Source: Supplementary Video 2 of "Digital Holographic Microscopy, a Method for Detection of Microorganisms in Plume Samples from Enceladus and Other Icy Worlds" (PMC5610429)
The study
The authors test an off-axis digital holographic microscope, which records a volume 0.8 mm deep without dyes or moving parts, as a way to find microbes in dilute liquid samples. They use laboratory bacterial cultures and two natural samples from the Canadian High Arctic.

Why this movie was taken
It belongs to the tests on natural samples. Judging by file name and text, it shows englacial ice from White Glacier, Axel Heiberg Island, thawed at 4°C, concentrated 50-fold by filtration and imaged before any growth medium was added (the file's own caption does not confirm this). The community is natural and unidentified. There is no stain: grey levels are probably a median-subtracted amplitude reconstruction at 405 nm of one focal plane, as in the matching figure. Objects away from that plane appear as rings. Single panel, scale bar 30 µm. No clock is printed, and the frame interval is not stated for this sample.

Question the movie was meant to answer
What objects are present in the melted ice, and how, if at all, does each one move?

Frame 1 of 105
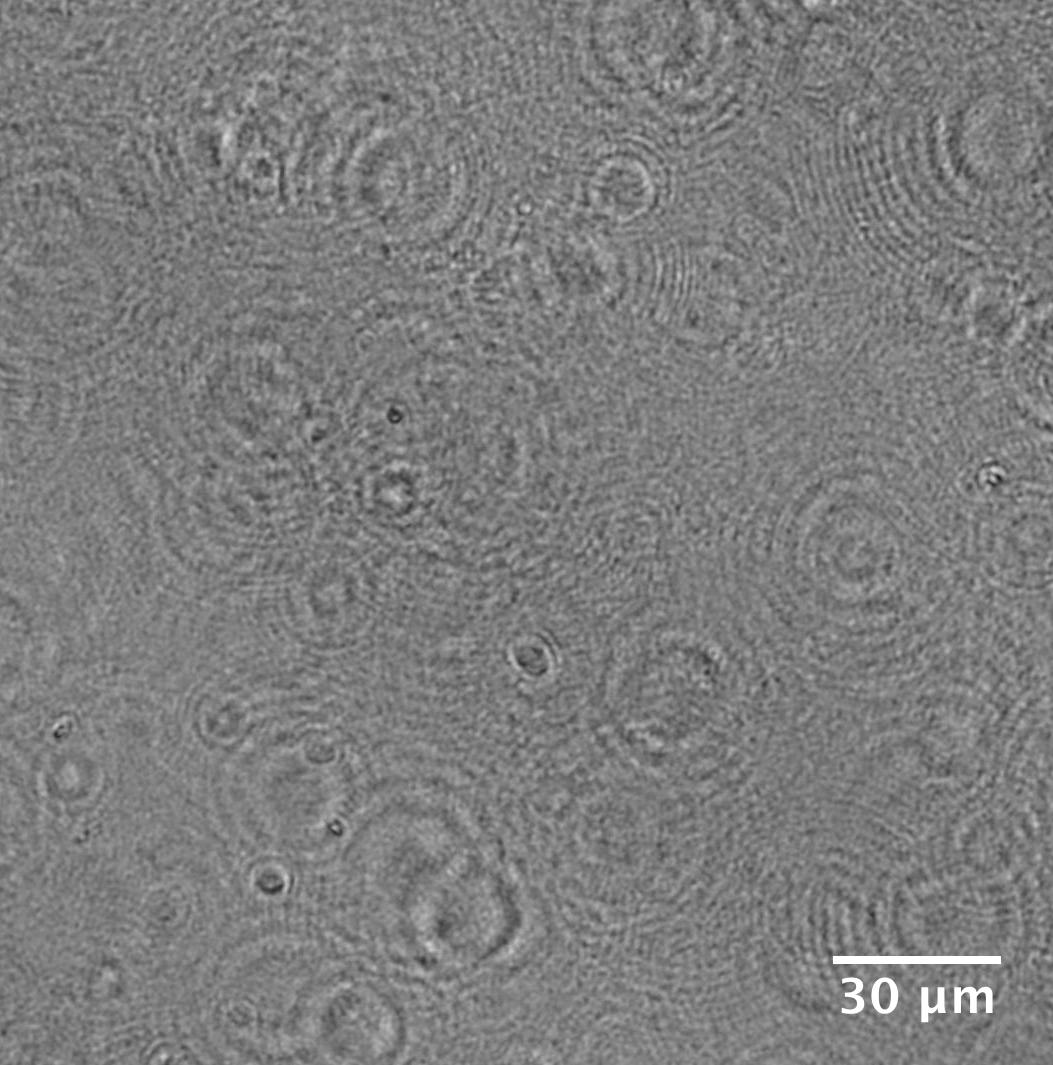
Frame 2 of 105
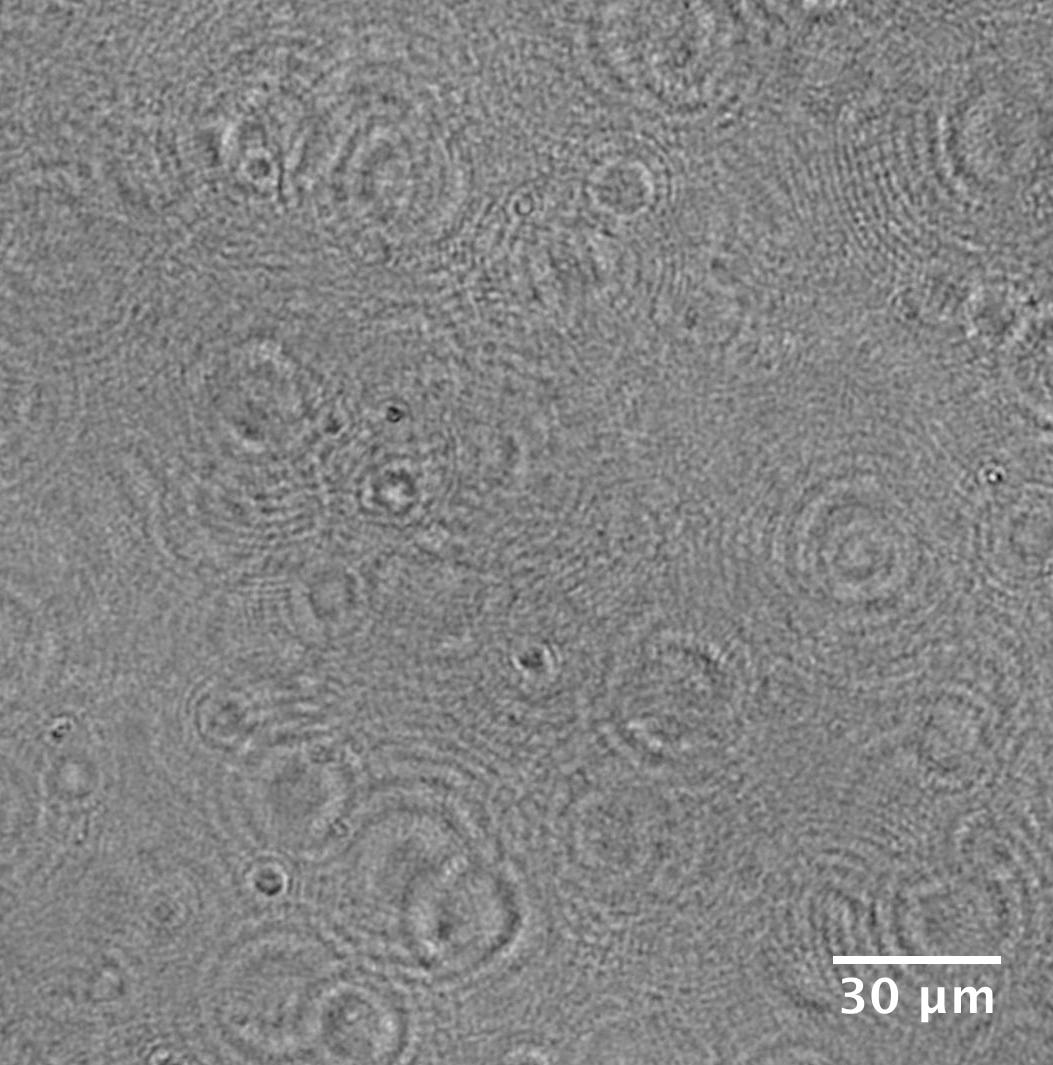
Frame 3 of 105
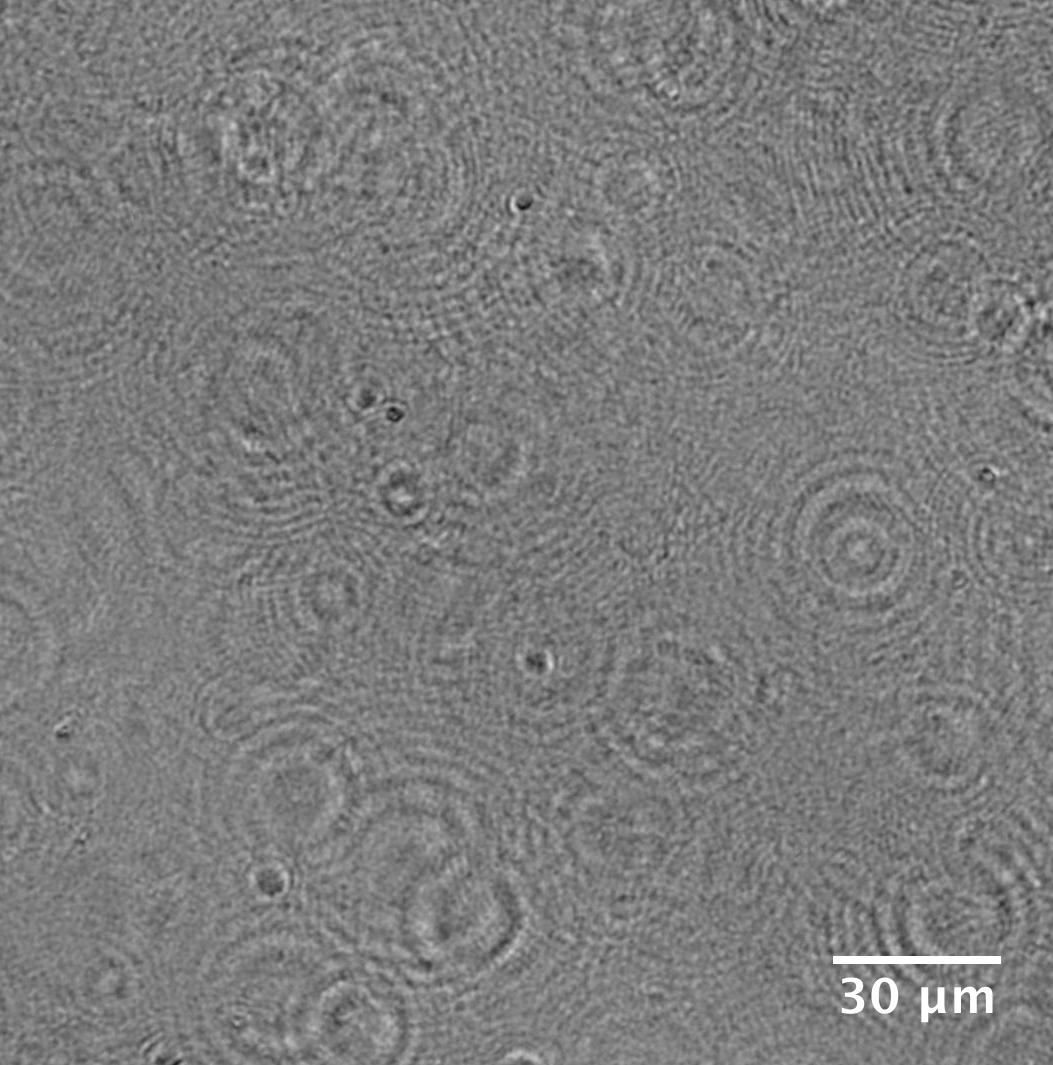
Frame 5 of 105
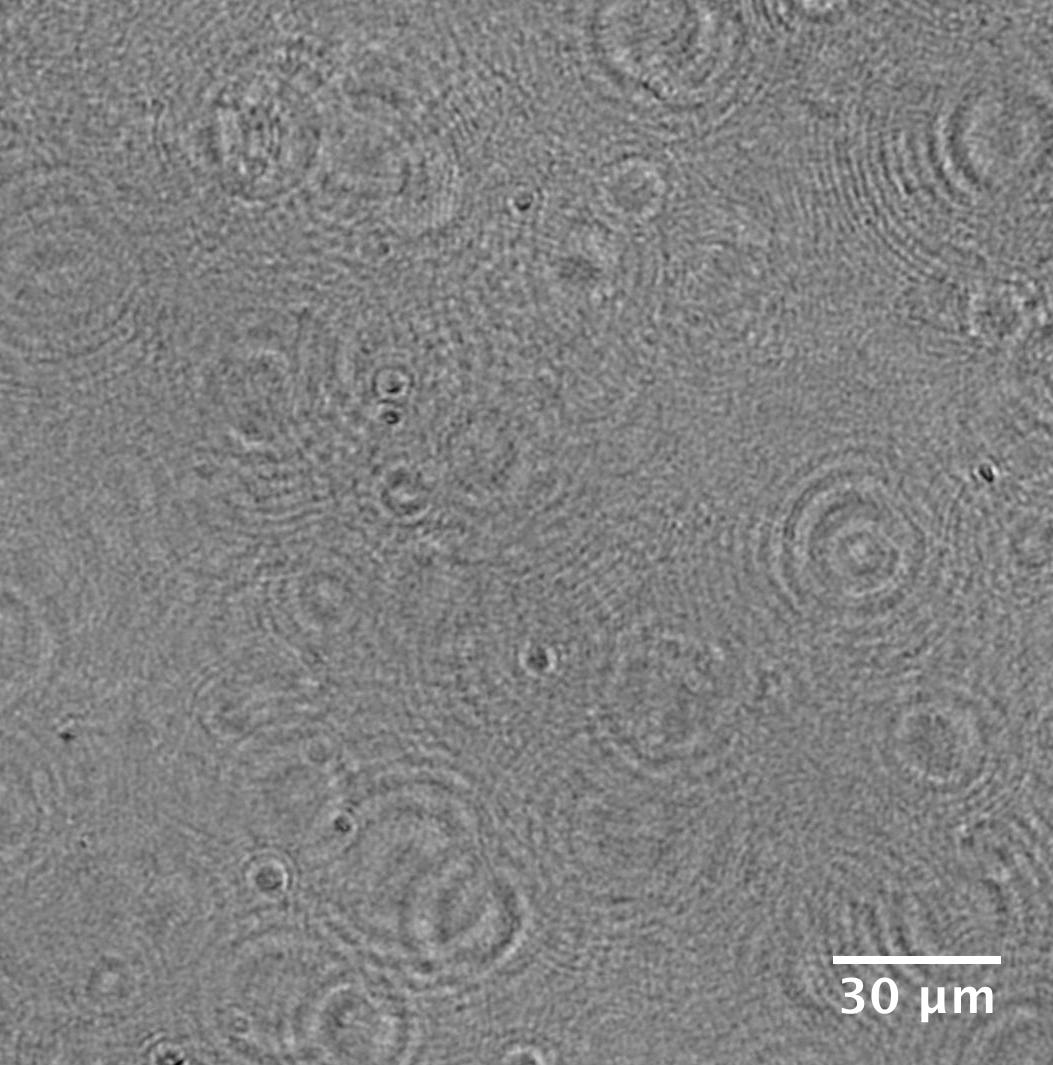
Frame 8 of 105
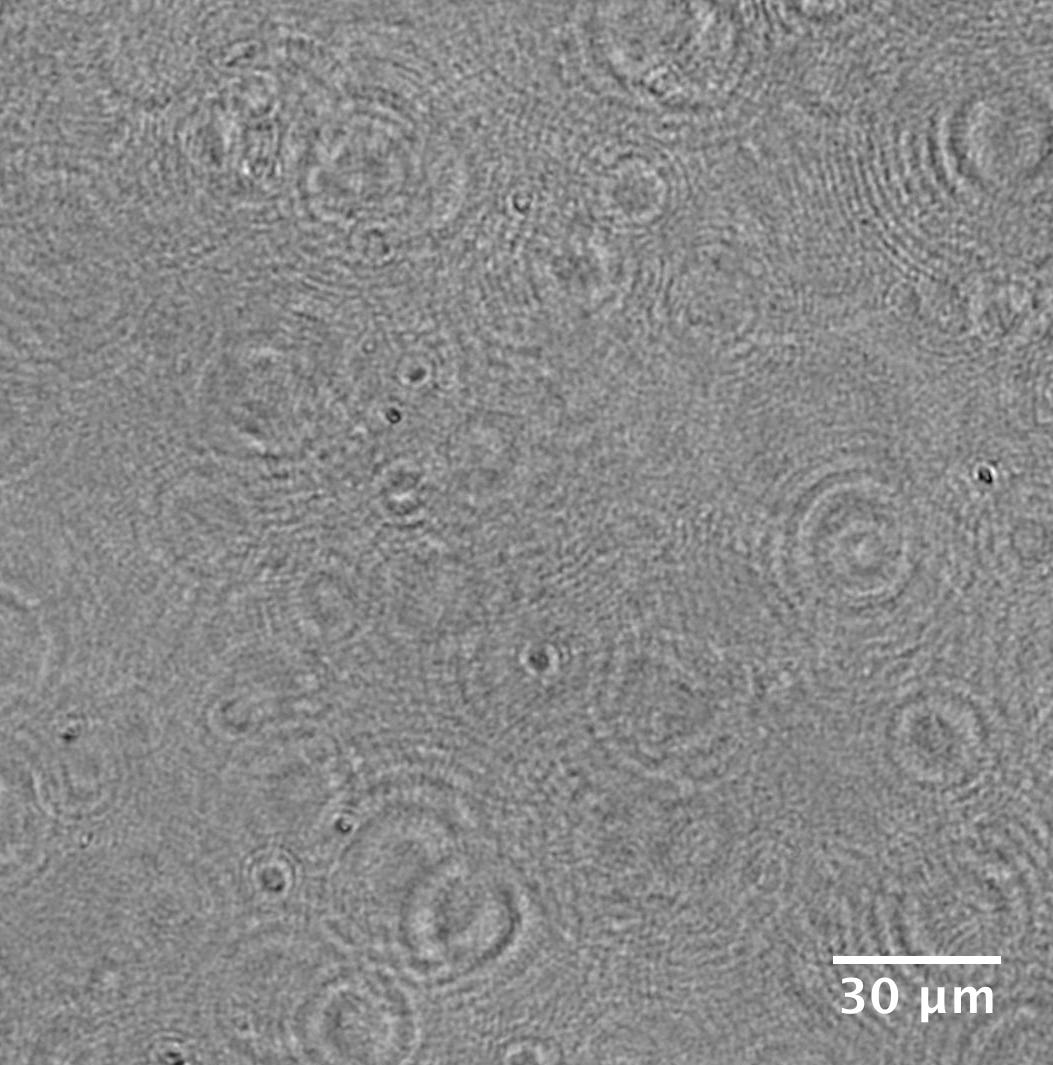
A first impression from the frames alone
The swimmer's bends cancel instead of adding up, so its heading is steadier than thermal turning of a small cell would predict. Seen, from rough readings on the contact sheets: the long-range heading is about 34-36 degrees above the rightward axis in the early (3-27), middle (27-51) and late (51-83) thirds. Locally the path flattens (about 25 degrees around frames 3-8) and then returns. In a rotational random walk such errors should accumulate. By the Stokes-Einstein relation, a 1-2 µm sphere in cold water loses its direction within roughly one to several seconds. If the recording lasts longer than that, something steadies or restores the heading. A long body or flagellar bundle, a helical path about a stable axis, or guidance by a gradient could do this. If the recording is only a second or two, ordinary persistence may be enough.

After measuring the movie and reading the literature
One glacier swimmer that barely loses its heading
The single swimming cell in this melted glacier ice (1 of 1) crosses about 135 µm so straight that its sideways wander is no more than the jiggle of nearby passive particles, so it turned less than thermal motion would turn a bare body about 1 µm in size; a long unseen flagellum could explain this but was not tested.

What could not be tested comes first: there is one swimmer (1 of 1), no clock, no depth tracking, no view of a flagellum and no exposure time. The cause of its steadiness is therefore inference.

What is seen is a remarkably straight run. I followed the object through 64 distinct holograms over 135 µm. The reader's three equal headings are really 31.8°, 37.9° and 34.9°, and shorter stretches range from 27° to 41°. The path nevertheless stays within 2 µm of one line.

'Bends cancel' needs rewording. Successive turning angles are anticorrelated (-0.64), but independent position errors and translational jiggle produce that. A simulated straight line with jiggle like the neighbours' reproduces the heading differences, sideways spread and heading correlation. No correcting turn is shown.

The steadiness itself survives. With turning, jiggle and measurement error fitted separately, the whole track wants no turning: at most 0.0013 rad² per hologram (95%). Its jiggle, 0.057 µm² per hologram, lies within the range of ten passive particles, 0.034-0.103. Simulated turning at 0.005 was always detected (25 of 25). Against this, frames 12-49 alone prefer slight turning, 0.0013, and each half alone limits it only to about 0.009.

The missing clock does not rescue ordinary persistence, because the neighbours' diffusion measures temperature, viscosity and frame interval together. If they are about 1 µm across, such a sphere should turn by about 0.19 rad² per hologram and a 2 µm sphere by 0.024. Both are excluded. Neighbour motion suits about 11 s at 6.67 holograms per second, while the Fig. 5b caption says 30 s; the conflict is unresolved.

The averaged image is elongated along travel in 7 of 7 blocks, which favours an oriented cell over a grain carried by flow. Motion blur could contribute, and one passive particle, D, also holds a steady axis. A hydrodynamic length near 10 µm would explain the heading, but such a rod should jiggle about three times less than fitted. Guidance, a small helix, flow at this depth and selection of a straight in-plane swimmer are not excluded.

The paper plots this track in Fig. 5b without measuring its heading; its 10 µm scale label there disagrees threefold with the movie. Heading stabilisation by flagella or length is established in haloarchaea and E. coli. What is new is one upper limit for one cell, worth repeating with timestamps, 3-D tracks and more swimmers.

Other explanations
1. Ordinary persistence because the recording is short: under 5%. Neighbour diffusion sets the thermal scale without a clock. At 6.67 holograms/s (stated only for the lab cultures) the track is about 11 s and neighbour D about 0.43 µm²/s, right for 1 µm spheres at room temperature; the Fig. 5b caption says 30 s. The two disagree and I cannot settle which is right, but neither is short.
2. Guidance or active restoring (chemical gradient, magnetic field): about 8%. Not needed by the fit, no test possible with one heading; not excluded.
3. Helical path about a stable axis: about 10%. Sideways periodogram peak 0.34 is typical of straight-plus-jitter (median 0.39, p = 0.65); contrast p = 0.59. Helices below the jitter or faster than the sampling are not excluded.
4. Passive particle carried by flow: about 8%. It too would show zero heading diffusion and passive jitter, so the main result does not separate it. Against: in-plane neighbours drift about 0.1 µm per hologram against 1.88, particle A, which the object passes, moves only about 22 px in the whole movie, and the image is aligned with travel. The test of flow at other depths (ring drift) was too noisy to use.
5. Wall alignment or selection of a straight in-plane track: about 14%. Depth was not measured. Wall contact does not by itself lock heading in the plane.

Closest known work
Nearest: PMC7478972 (passages opened): holographic 3-D tracking of haloarchaea; archaella stabilise heading against Brownian rotation, Dr 0.077-0.081 s⁻¹, like an ellipsoid about three times the cell length, similar to Caulobacter. Same principle; differs in organism, medium, over a thousand tracks, and higher Dr (mine below about 0.009 s⁻¹ only if 6.67 holograms/s).
PMC5435708 (passages opened): straightness of E. coli runs rises with cell length; cites the proposal that flagella stabilise runs.
PMC6126814 (passages opened): Salmonella directional persistence depends on bundle stability set by hook length.
PMC3329434 (passages opened): 0.16 rad²/s for a 1 µm radius sphere; tumbles modelled as active rotational diffusion.
PMC4728210 (passages opened): similar instrument on Greenland sea ice; trajectories and speeds, no heading statistics in passages read.
PMC8401815: opened by keyword only, no match.
Left as new: one upper limit on heading diffusion for one swimmer from englacial ice. Search covered titles and abstracts of open papers only.

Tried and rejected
Repeated frames and two time gaps: found and handled. Whole-field drift: too small, and steps uncorrelated between particles. Periodic path: an apparent p = 0.0 from shuffling vanished against a random-walk null (p = 0.65). First track mis-assigned frames 4, 5 and 7, corrected. Ring drift at other depths: noisy, not used. Step is the same (1.96 and 1.99 µm) across file gaps of 1 or 2, so repeats are export padding, not elapsed time.

